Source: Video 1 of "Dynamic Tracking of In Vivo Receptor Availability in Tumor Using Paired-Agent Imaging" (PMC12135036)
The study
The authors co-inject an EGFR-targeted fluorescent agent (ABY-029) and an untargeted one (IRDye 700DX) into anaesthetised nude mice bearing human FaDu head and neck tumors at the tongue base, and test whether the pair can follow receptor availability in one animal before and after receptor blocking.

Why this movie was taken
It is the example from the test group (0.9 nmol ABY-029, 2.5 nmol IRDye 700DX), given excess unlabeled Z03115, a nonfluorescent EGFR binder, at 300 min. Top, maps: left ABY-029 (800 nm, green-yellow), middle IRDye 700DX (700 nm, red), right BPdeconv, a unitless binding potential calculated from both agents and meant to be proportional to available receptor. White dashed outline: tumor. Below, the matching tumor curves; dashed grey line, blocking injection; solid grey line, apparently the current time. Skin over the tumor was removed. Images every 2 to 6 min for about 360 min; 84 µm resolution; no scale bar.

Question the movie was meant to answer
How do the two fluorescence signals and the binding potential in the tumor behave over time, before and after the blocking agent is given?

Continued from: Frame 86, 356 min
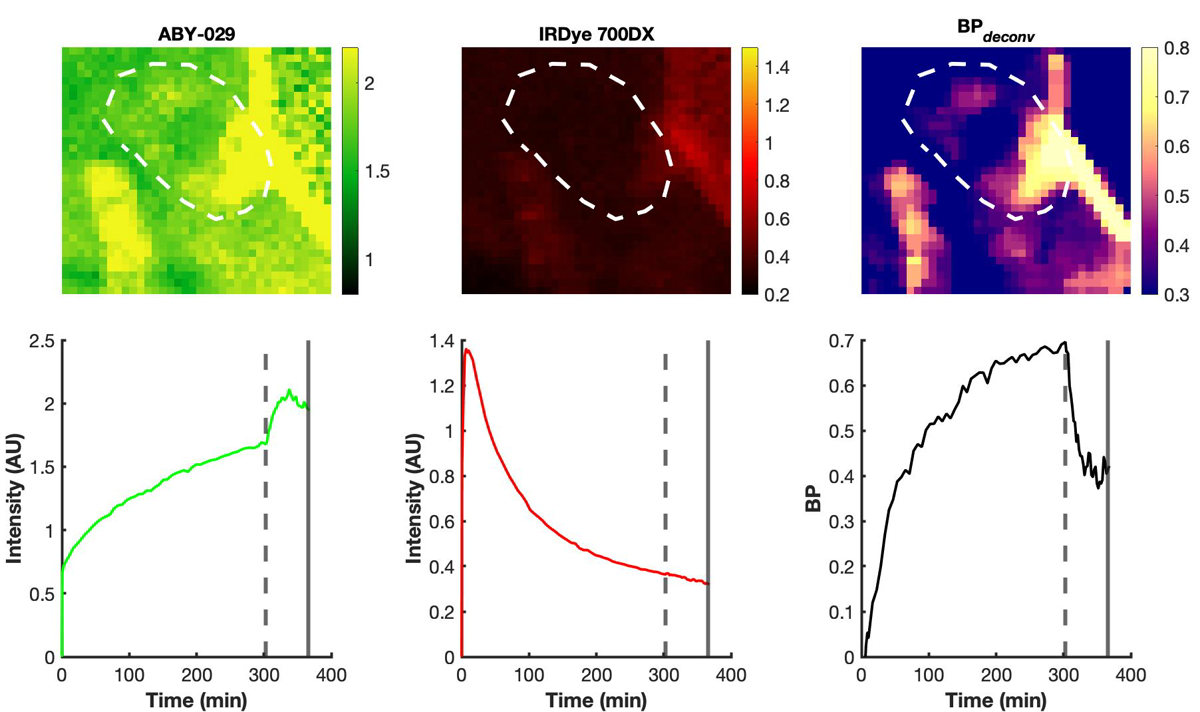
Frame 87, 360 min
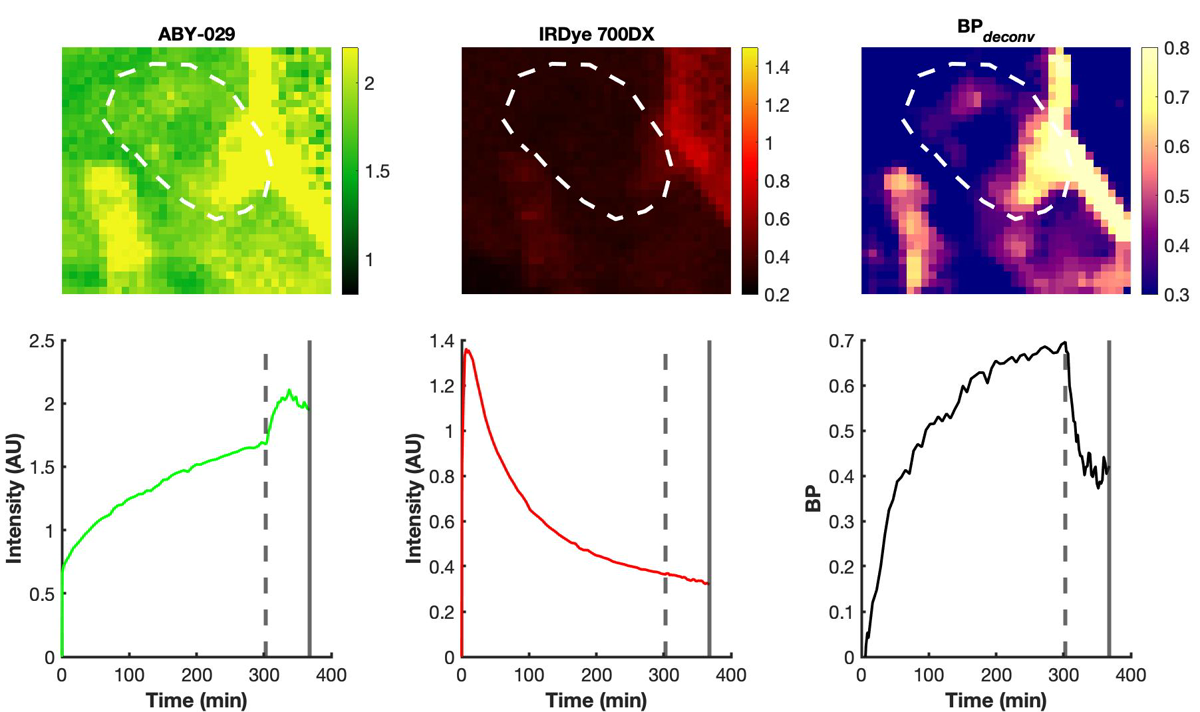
EGFR in the tumor probably stays largely occupied by Z03115, with no sign of receptors becoming available again. The movie's time line advances only about two minutes, to roughly 368 min, too little to reveal slow unblocking. Tumor BPdeconv stays near 0.42, IRDye 700DX near 0.32, and ABY-029 near 1.95, still above its pre-block level.

The small changes are mixed: the upper tumor reshuffles within 0.3 to 0.5, while the neighboring strip brightens in both BPdeconv and IRDye 700DX. That strip has flickered throughout, so this is probably motion or unstable signal, not binding.

The run therefore ends with the two readouts still disagreeing: ABY-029 intensity suggests more target, whereas BPdeconv reports less available EGFR. In the paper's vehicle-control mouse, BPdeconv stays flat at 0.71 for the same hour while ABY-029 eases from 1.49 to 1.44, so neither elapsed time nor a vehicle injection readily explains the divergence here. That mouse has no displaced ABY-029, however, so it cannot exclude some response of the calculation to the returning agent. Bright BPdeconv at the lower margin and outside patch keeps the residual from being read simply as unblocked receptor.

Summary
FaDu tumor cells carry EGFR, which ABY-029 can bind. IRDye 700DX follows delivery and washout without binding, and BPdeconv combines the two to estimate available receptor. Times are from the movie's own time line. IRDye 700DX fills the tumor within minutes, peaking near 1.36, then drains to about 0.37 by 297 min. ABY-029 instead climbs from about 0.7 to 1.68, probably because EGFR retains it. BPdeconv rises from near zero to 0.5 by 95 min, slows after about 200 min, and reaches 0.69 before blocking, as binding nears balance.

After Z03115 at about 300 min, BPdeconv falls to 0.47 by 320 min and then wavers around 0.37 to 0.44 until 368 min. The blocker is probably occupying EGFR. ABY-029 nevertheless rises to about 2.1 near 340 min, probably because agent displaced from normal organs returns through the blood, then eases to 1.95. IRDye 700DX keeps falling smoothly to 0.32, so tumor delivery appears undisturbed.

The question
Before blocking, tumor ABY-029 rises, IRDye 700DX falls after its early peak, and BPdeconv climbs toward a plateau. After blocking, BPdeconv drops about 40%, ABY-029 rises and then partly declines, and IRDye 700DX continues its slow fall. The movie answers this descriptive question clearly for this one tumor: the frames labeled 80 and 218 min show the approach to baseline, and those labeled 310 and 360 min the response. The paper's vehicle-control mouse strengthens the link to blocking: after its injection BPdeconv stays at 0.71 and ABY-029 slips from 1.49 to 1.44. The positive-control mouse, whose treatment its movie does not state, repeats the pattern: ABY-029 steps up from 2.23 to 2.50 as BPdeconv falls from about 0.77 to 0.51. It is still only partly shown that BPdeconv measures available EGFR, because there is no independent receptor measurement, the calculation might respond to returning ABY-029 itself, and the unstable lower margin raises the tumor average.

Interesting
1. After blocking, ABY-029 rises inside and outside the tumor without a matching general rise in IRDye 700DX, and vehicle injection does not reproduce this. EGFR-rich normal organs, probably including liver, could act as a reservoir that releases ABY-029. In mice, unlabeled Z03115 cuts liver uptake of labeled Z03115 and increases tumor uptake (PMC6424230), and liver acts as a depot for a related EGFR affibody (PMC6162391). I am fairly confident. Serial plasma sampling and liver imaging would test it.

2. Outside the lower margin, blocking looks even. The center, the upper tumor and its brightest focus each lose 0.22 to 0.25 in 20 minutes, so the focus that stays higher was simply higher to begin with. Nearby tissue on that side falls equally, which could be blocking of mouse EGFR or a shift in the calculation. Confidence is moderate, because the map's floor of 0.3 hides how far the center finally falls. EGFR staining, labeled Z03115 and a map without the floor would help. I would exclude the lower margin, where motion is likely.

3. A patch outside the tumor rivals it before blocking, then weakens less and persists. It may combine normal EGFR binding with slow washout or nonspecific trapping. Salivary gland is a candidate: in this tongue tumor model its binding potential was not significantly different from tumor (PMC9527767). Confidence is moderate for a mixture, low for tissue identity. Histology, a nonbinding affibody carrying ABY-029's dye, and blocker given beforehand would help.

